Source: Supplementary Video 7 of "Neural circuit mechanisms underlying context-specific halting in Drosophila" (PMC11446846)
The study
The authors use optogenetics, imaging and connectome-based models to ask how neurons make a walking adult fly halt. BRK is one of the neuron types studied; it has six cells, one per leg segment of the nerve cord.

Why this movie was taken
To see what BRK stimulation does to front-leg femur muscles, here with light given while the muscles are already spontaneously active. All muscles express the calcium sensor GCaMP6f (MHC-LexA; brighter when calcium rises); BRK neurons express the red-light-activated channel CsChrimson. Two-photon (2P) imaging of the left front leg in female flies, with the femur–tibia (FeTi) joint glued extended (left panel, roughly 123–147°) or flexed (right panel, roughly 10–27°). Labelled arrowheads, added by the authors, name the flexor, extensor, accessory flexor-a and accessory flexor-b. A red dot marks light ON (655 nm, about 2 s). Played at 0.5× speed; the paper gives 6 Hz for its 2P muscle imaging. No clock or scale bar is visible in the two frames seen.

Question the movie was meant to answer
Does activity in each femoral muscle change when BRK is stimulated, and does this depend on joint position?

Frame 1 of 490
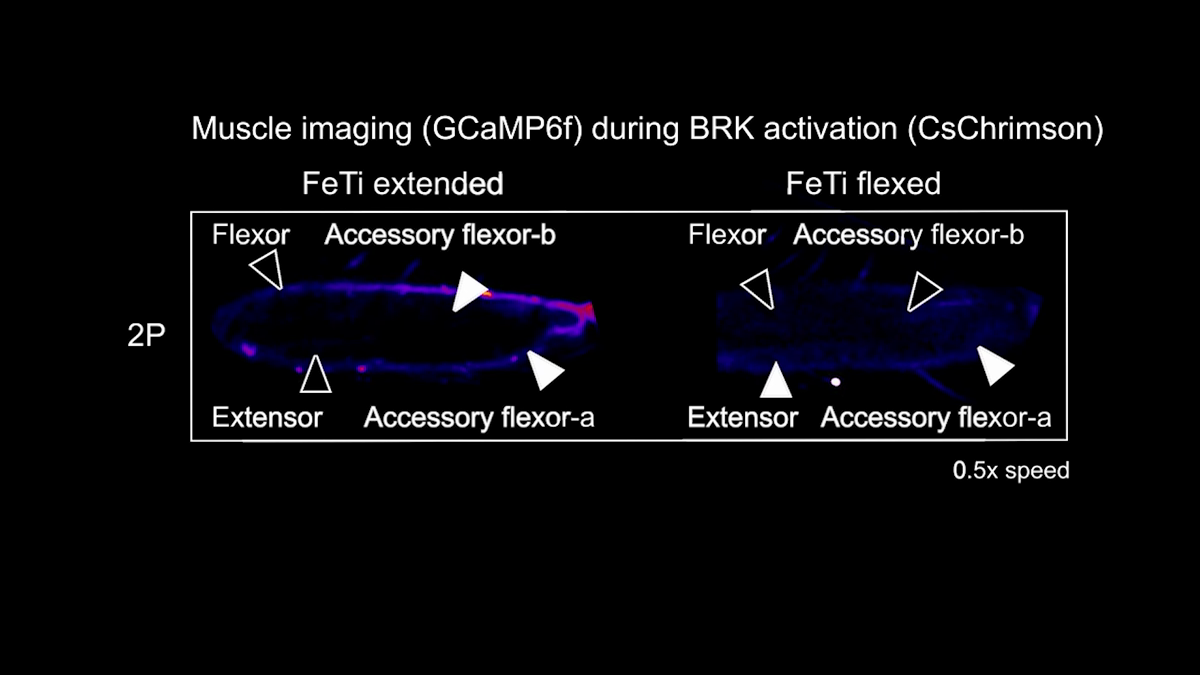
The fly's front-leg femur holds antagonistic muscles that move the tibia: the extensor opens the femur–tibia joint, while the main flexor and the accessory flexors close it. Motor neurons in the nerve cord excite these fibres, and the calcium rise that couples excitation to contraction brightens GCaMP6f. The reporter therefore follows muscle activation, not force or movement, which the glued joint largely prevents.

BRK lies upstream, with one cell per leg segment of the nerve cord. Red light will depolarise these cells through CsChrimson, so any muscle response must pass through nerve-cord circuits and motor neurons. Holding the joint extended or flexed fixes muscle length and the feedback from leg proprioceptors, testing whether BRK sends one fixed command or a posture-dependent one, such as resisting displacement from the current pose.

At this moment the light is off and both femurs look quiet. The extended femur's interior is almost black at all four labelled muscles; its bright rim and bristles are probably autofluorescent cuticle rather than muscle calcium. The flexed femur shows only a faint, diffuse signal, with no muscle standing out. The spontaneous activity that BRK stimulation is meant to meet is not yet evident, making this a low-calcium reference.

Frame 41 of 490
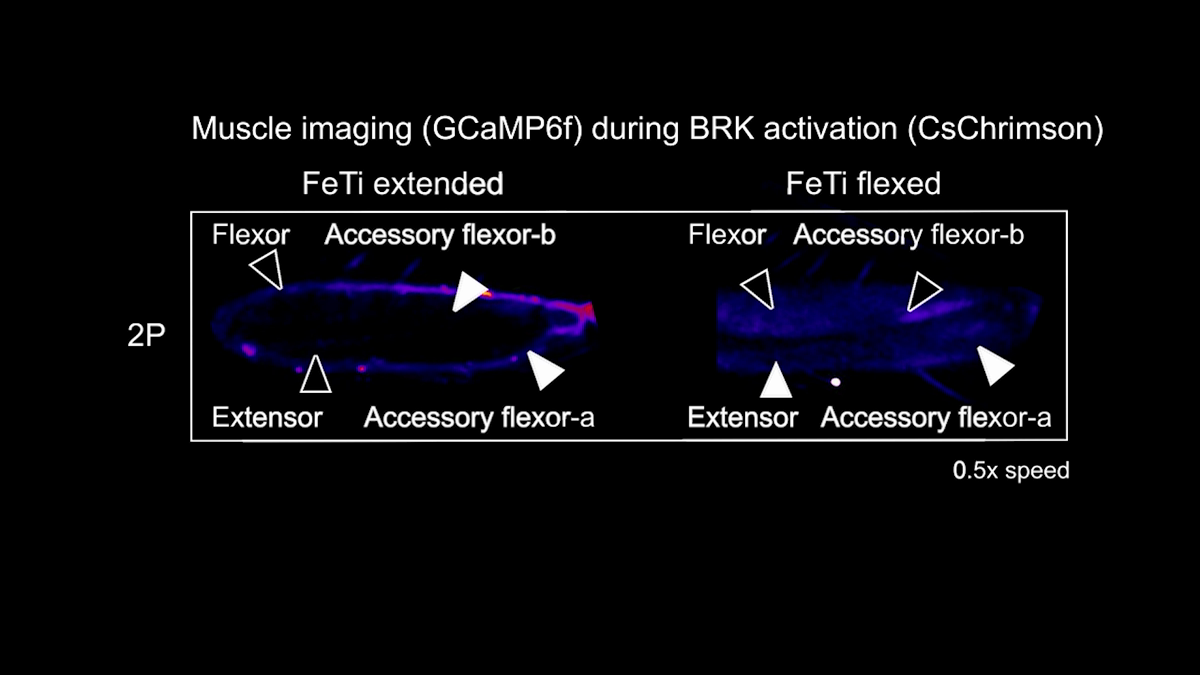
The fly has begun to recruit flexor muscles spontaneously in the flexed femur. No light marker has appeared, so this drive does not come from BRK stimulation and is probably ordinary nerve-cord motor output, such as an attempted leg movement.

After staying quiet for most of the interval, the main flexor brightens abruptly at its end, together with accessory flexor-b, whose fibres form the strongest streak toward the tibia. Their near-simultaneous calcium rise suggests that motor neurons to both synergists share excitatory input. The extensor side brightens much less, across a dark seam that probably separates the antagonists, so the burst favours flexion; scattered signal from neighbouring fibres could explain some of the weak rise there. Because the joint is glued, these fibres probably contract almost isometrically.

The extended femur remains silent at all four muscles. Since neither leg is being stimulated, this difference may reflect only when each fly happens to become active, and says nothing yet about posture-dependent BRK control.

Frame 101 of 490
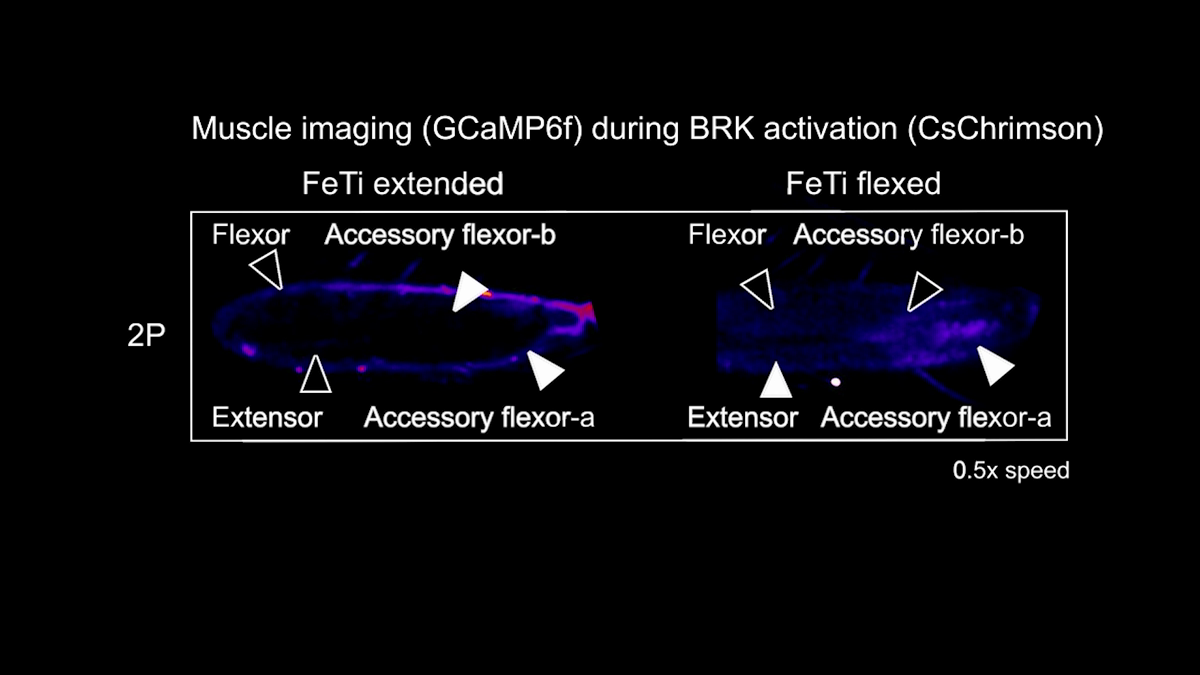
The flexed leg shifts its spontaneous drive from one set of flexor muscles to another, still with no stimulation light. Accessory flexor-a switches on near the tibia while accessory flexor-b and the main flexor are still active. Calcium in those two then falls, leaving accessory flexor-a as the dominant signal; the extensor also returns to weak signal. The femur's outline and bristles stay in place, so focus drift is unlikely to explain the exchange.

The earlier co-activation of flexor and accessory flexor-b was therefore only one phase of a sequence, and the flexors do not act as a single pool. Their motor neurons are probably driven separately by nerve-cord circuits. Each change appears between successive displayed images, here about a third of a second apart, too coarse to time the handover exactly, and falling GCaMP6f trails the end of motor drive.

The extended femur remains silent. In the flexed leg, accessory flexor-a now provides the ongoing activity on which BRK's effect could be tested.

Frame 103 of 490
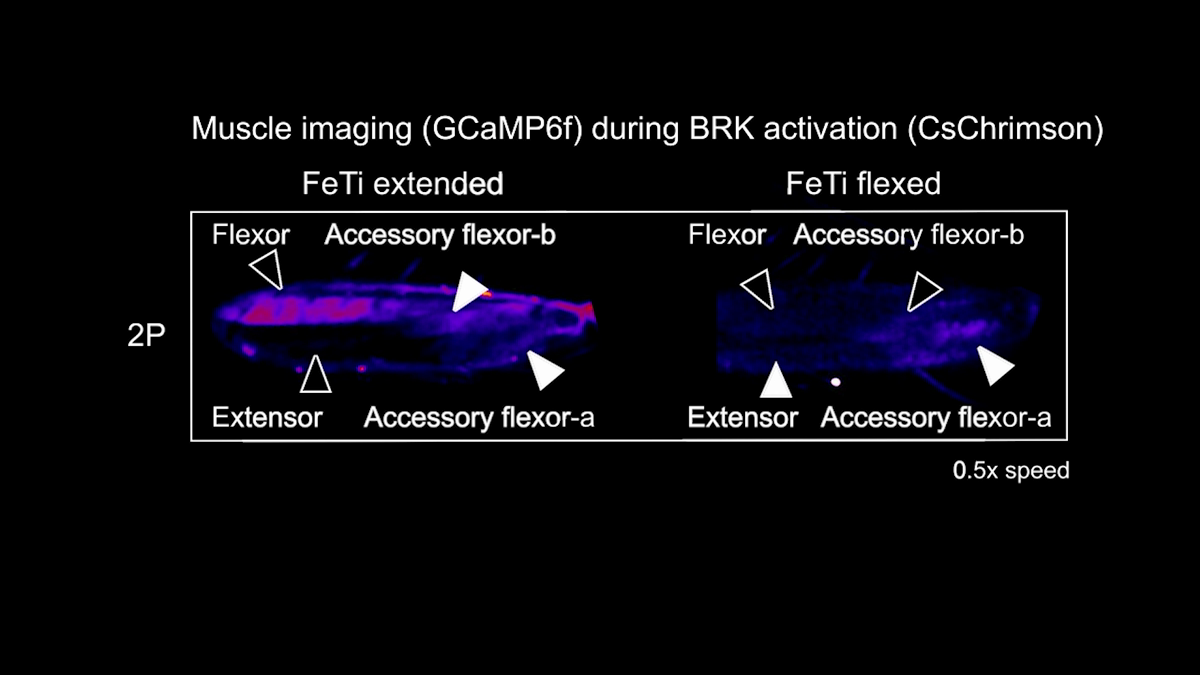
The fly with the extended joint now recruits its flexor muscles spontaneously, with no light marker on. From one image to the next, calcium jumps along the main flexor in the proximal femur, where the strip breaks into blocks that are probably bundles of fibres. Accessory flexor-b brightens more weakly, with a fainter, diffuse rise toward accessory flexor-a, while the extensor stays dark. The cuticle rim and bristles barely change, so this is a real muscle response rather than a shift in focus or gain.

Motor neurons to these synergists probably received a shared burst of excitation while extensor drive stayed low, as in an attempt to flex the tibia against the glue. The onset is no slower than one imaging interval, too coarse to rank which muscle fired first.

The flexed leg is unchanged, with accessory flexor-a still leading. The extended leg's earlier silence was therefore not imposed by its posture; both legs now offer ongoing activity for BRK to act on.

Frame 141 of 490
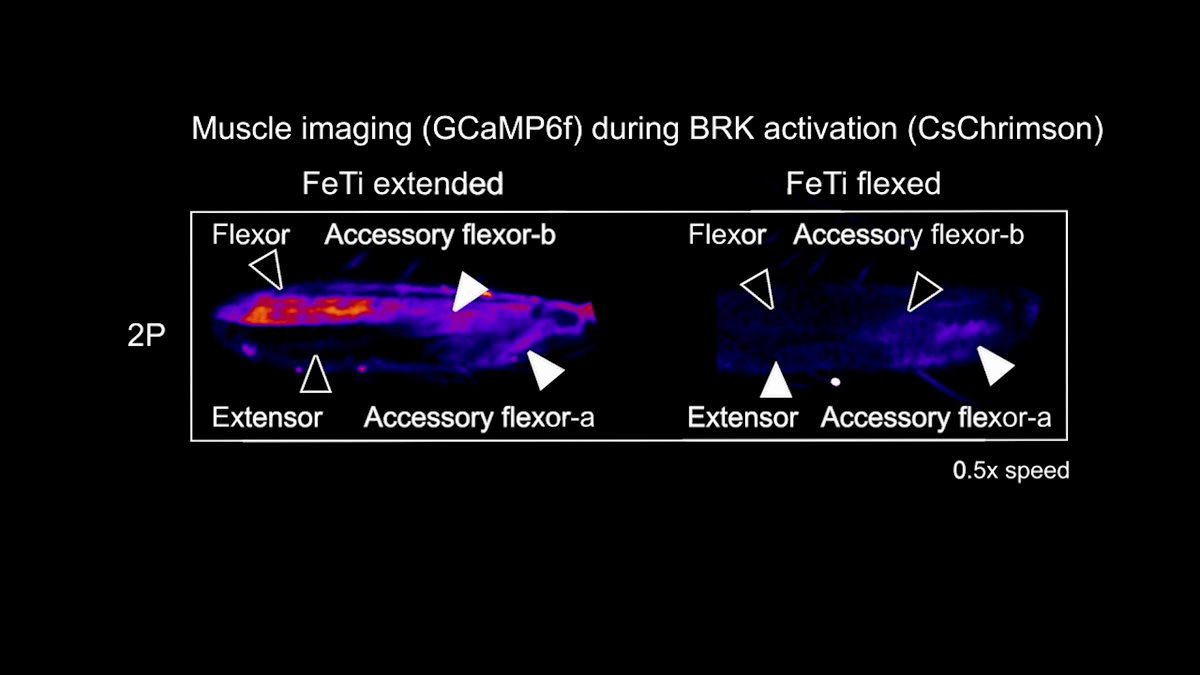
The fly with the extended joint strengthens its spontaneous flexor burst and adds accessory flexor-a. Calcium rises further in the main flexor, most intensely in its proximal bundles, and in accessory flexor-b, while accessory flexor-a emerges as a distinct oblique strip near the tibia. The extensor stays dark and the bright cuticular spots barely change, arguing against a general gain shift. No light marker is present, so BRK stimulation is not the cause.

Motor neurons to all three flexors are probably receiving stronger shared excitation, through faster firing or recruitment of additional units. In other work on fly legs, tibia flexor motor neurons are recruited in sequence as force demand grows, but GCaMP6f cannot separate that from calcium building up. The increase arrives in one step, with steady signal on either side that probably reflects held 2P images rather than a physiological plateau.

Accessory flexor-a stays active in the flexed leg, without a clear change. There it replaced its synergists; here it joins them, so flexor coordination is flexible.

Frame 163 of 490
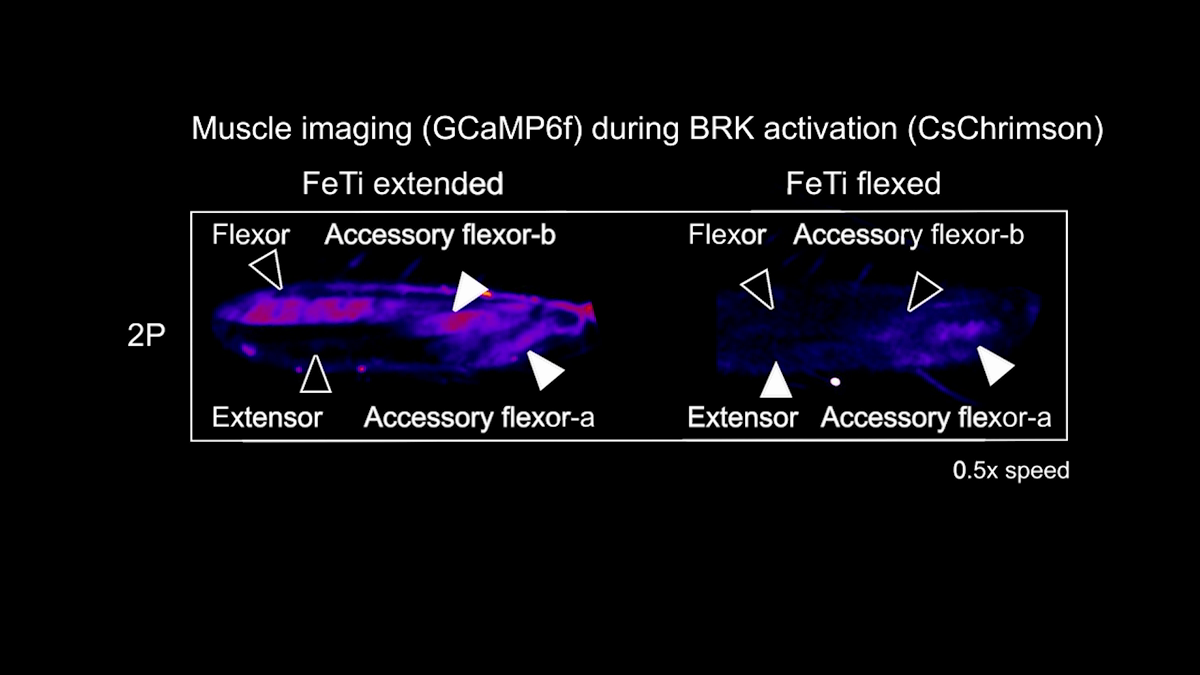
The extended leg's main flexor lets go and is then partly re-excited, while its accessory flexors stay active. Main flexor calcium drops sharply along the proximal femur just after the last note, stays low, then rises again in the same bundles, but short of its earlier peak. Accessory flexor-b meanwhile becomes somewhat brighter near its arrowhead, and accessory flexor-a holds its oblique strip toward the tibia. The extensor stays dark, and no light marker appears, so this is still spontaneous output.

Motor neurons to the main flexor are probably firing in phasic bursts, while those to the accessory flexors give steadier drive. This weakens my suggestion of one shared excitation to all three flexors: that input can at most be partial. The bundles relighting together suggests that the same motor units are recruited again, though the calcium signal cannot identify them.

The flexed leg's accessory flexor-a remains active without clear change. Such spontaneous swings mean a drop after light onset alone would not prove BRK inhibition.

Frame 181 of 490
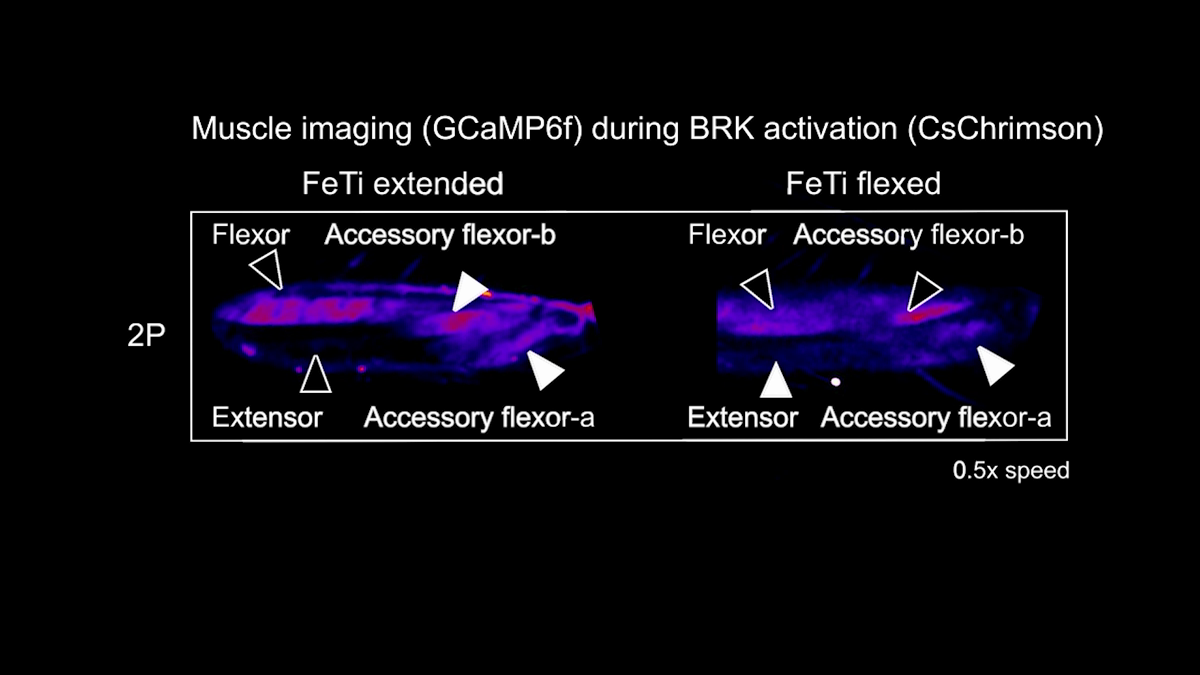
The fly with the flexed joint re-recruits its main flexor and accessory flexor-b, while accessory flexor-a keeps working. The main flexor goes from near-dark to bright along the proximal femur, and accessory flexor-b lights up again as a compact streak, more strongly than in its first burst. Accessory flexor-a loses only about a tenth of its signal; it stands out less mainly because its neighbours are now brighter. The extensor stays near its faint earlier level across the dark seam, and the bristles hold still, so neither a gain change nor a focus shift explains the burst. No light marker is on, so this is still spontaneous.

The same pair rising together twice strengthens the idea that motor neurons to the main flexor and accessory flexor-b share some excitation here. Accessory flexor-a is steadier: it came on after the first burst began and has stayed active through the pair's silence and return. That argues against strict alternation or strong reciprocal inhibition between these synergists, and fits a tonic drive of its own beside their phasic drive. All three flexors are now active in both legs; the extended leg shows no clear change.

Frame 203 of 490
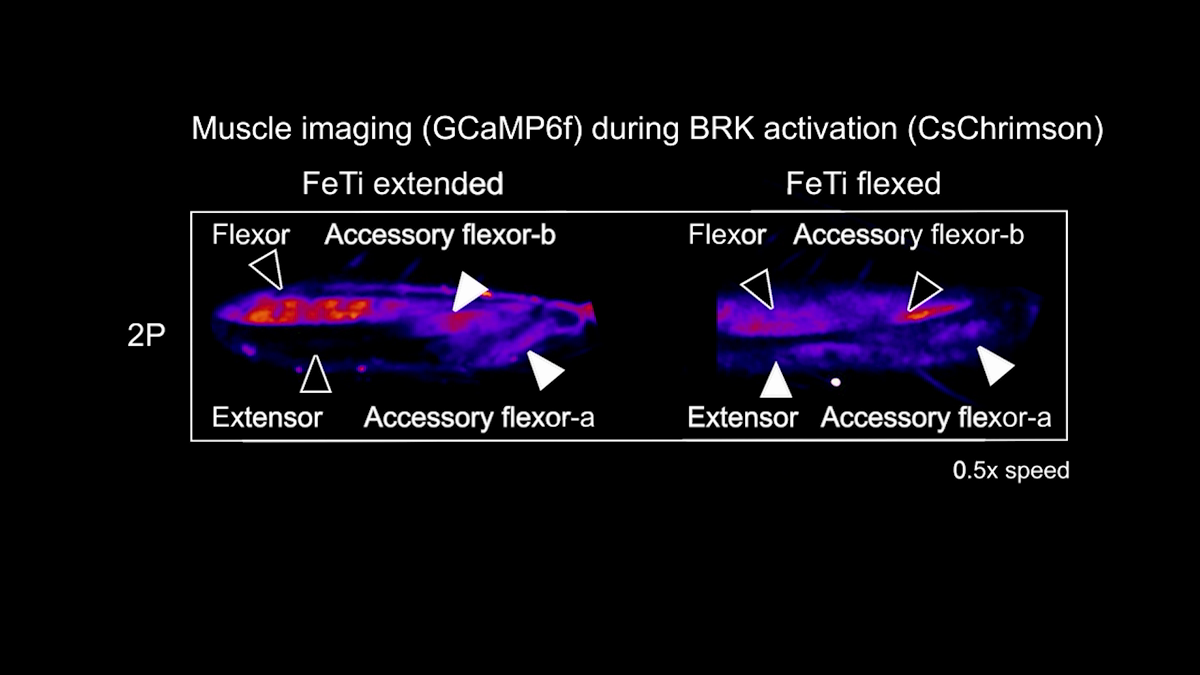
The flexed leg now recruits its extensor while the flexors are still active, so antagonists co-contract for the first time in this movie. A distinct calcium strip appears on the extensor side, just distal to its arrowhead, as the main flexor and accessory flexor-b brighten further. The seam between them stays dark and the strip has its own edges, so scatter from the flexors is an unlikely cause. Flexor drive is evidently not silencing extensor motor neurons here; both probably share excitation, which would stiffen the joint. Activity in only part of the extensor may mean that some of its fibres are recruited, or that the others lie outside the optical plane. Accessory flexor-a stays modest.

In the extended leg, main flexor calcium climbs in two steps while the accessory flexors hold nearly steady and the extensor stays dark, supporting separate phasic drive to the main flexor. No light marker is present, so co-contraction can arise without BRK stimulation and would not by itself be a signature of it.

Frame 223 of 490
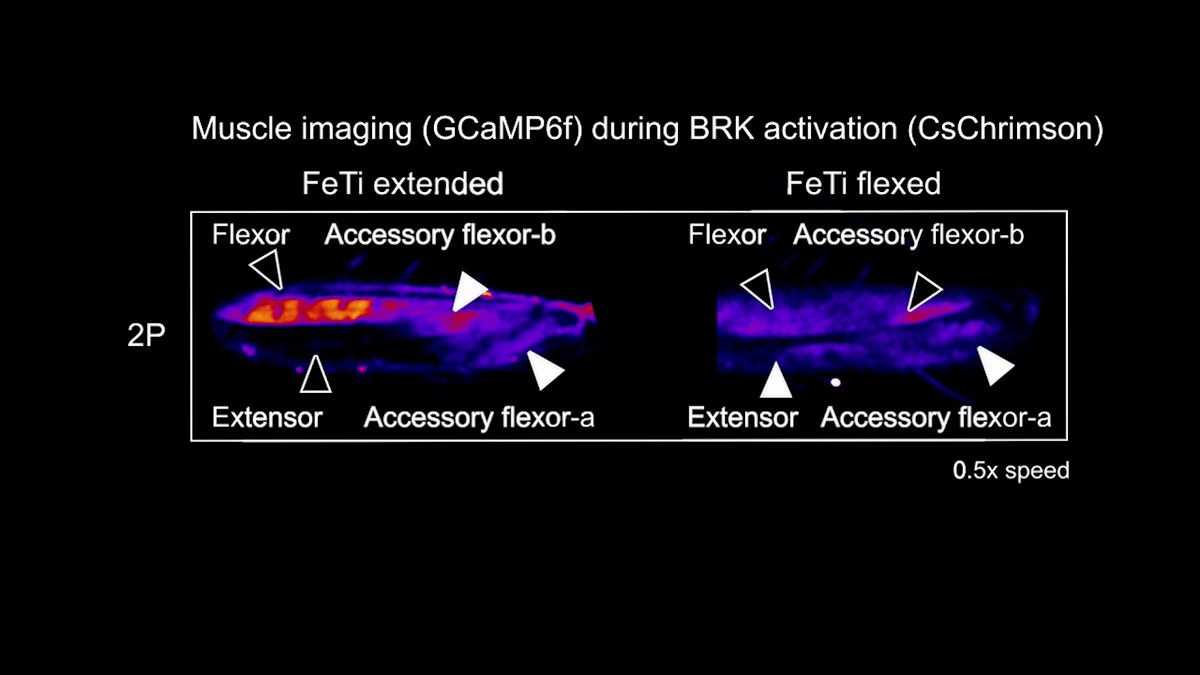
The fly with the flexed joint begins to relax the co-contraction. Calcium falls in accessory flexor-b and the main flexor within a single imaging step, and the extensor strip dims slightly with them. Antagonists weakening together fit the idea of shared excitation now waning, rather than flexor and extensor motor neurons taking turns. Residual signal could mean continued weaker firing or simply slow clearance of calcium from GCaMP6f after firing stopped. Accessory flexor-a does not follow the decline; its fibres stay modestly active and perhaps brighten a little, consistent with its partly separate drive.

The extended leg moves the other way: its main flexor gains calcium in the same proximal bundles, while the accessory flexors hold steady and the extensor stays dark. Its motor neurons are probably firing faster or more of them are recruited. No light marker is on, so the flexed leg's decline is spontaneous, exactly the kind of fall that could be mistaken for BRK inhibition.

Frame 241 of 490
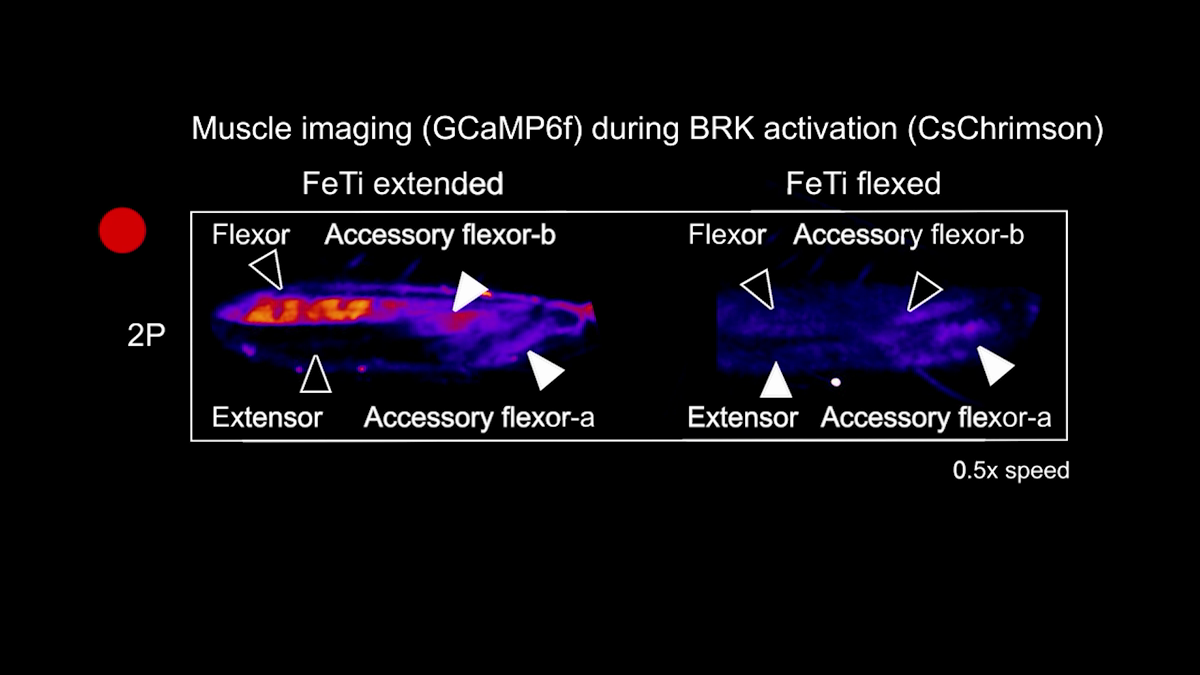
The fly's BRK neurons now receive their first light, shown by the marker, and CsChrimson should be depolarising them, but no muscle response can yet be credited to BRK. In the extended leg, the main flexor is at its brightest, both accessory flexors persist and the extensor remains dark. This is still the image shown before the light came on, so it records only the state on which BRK will act.

The flexed leg has a new image, and its co-contraction is collapsing. The main flexor, accessory flexor-b and extensor each lose about 60% of their calcium above rest in one step, but none has reached background; accessory flexor-a holds its level and again behaves separately. Such matched losses fit shared excitation being withdrawn from all three. The decline had begun in darkness, and this larger step arrives together with the marker, so it is probably spontaneous relaxation plus GCaMP6f decay, although an early BRK contribution cannot be excluded. The two legs therefore enter stimulation in different states, strong ongoing flexor drive when extended and fading co-contraction plus accessory flexor-a when flexed, which complicates any comparison of posture.

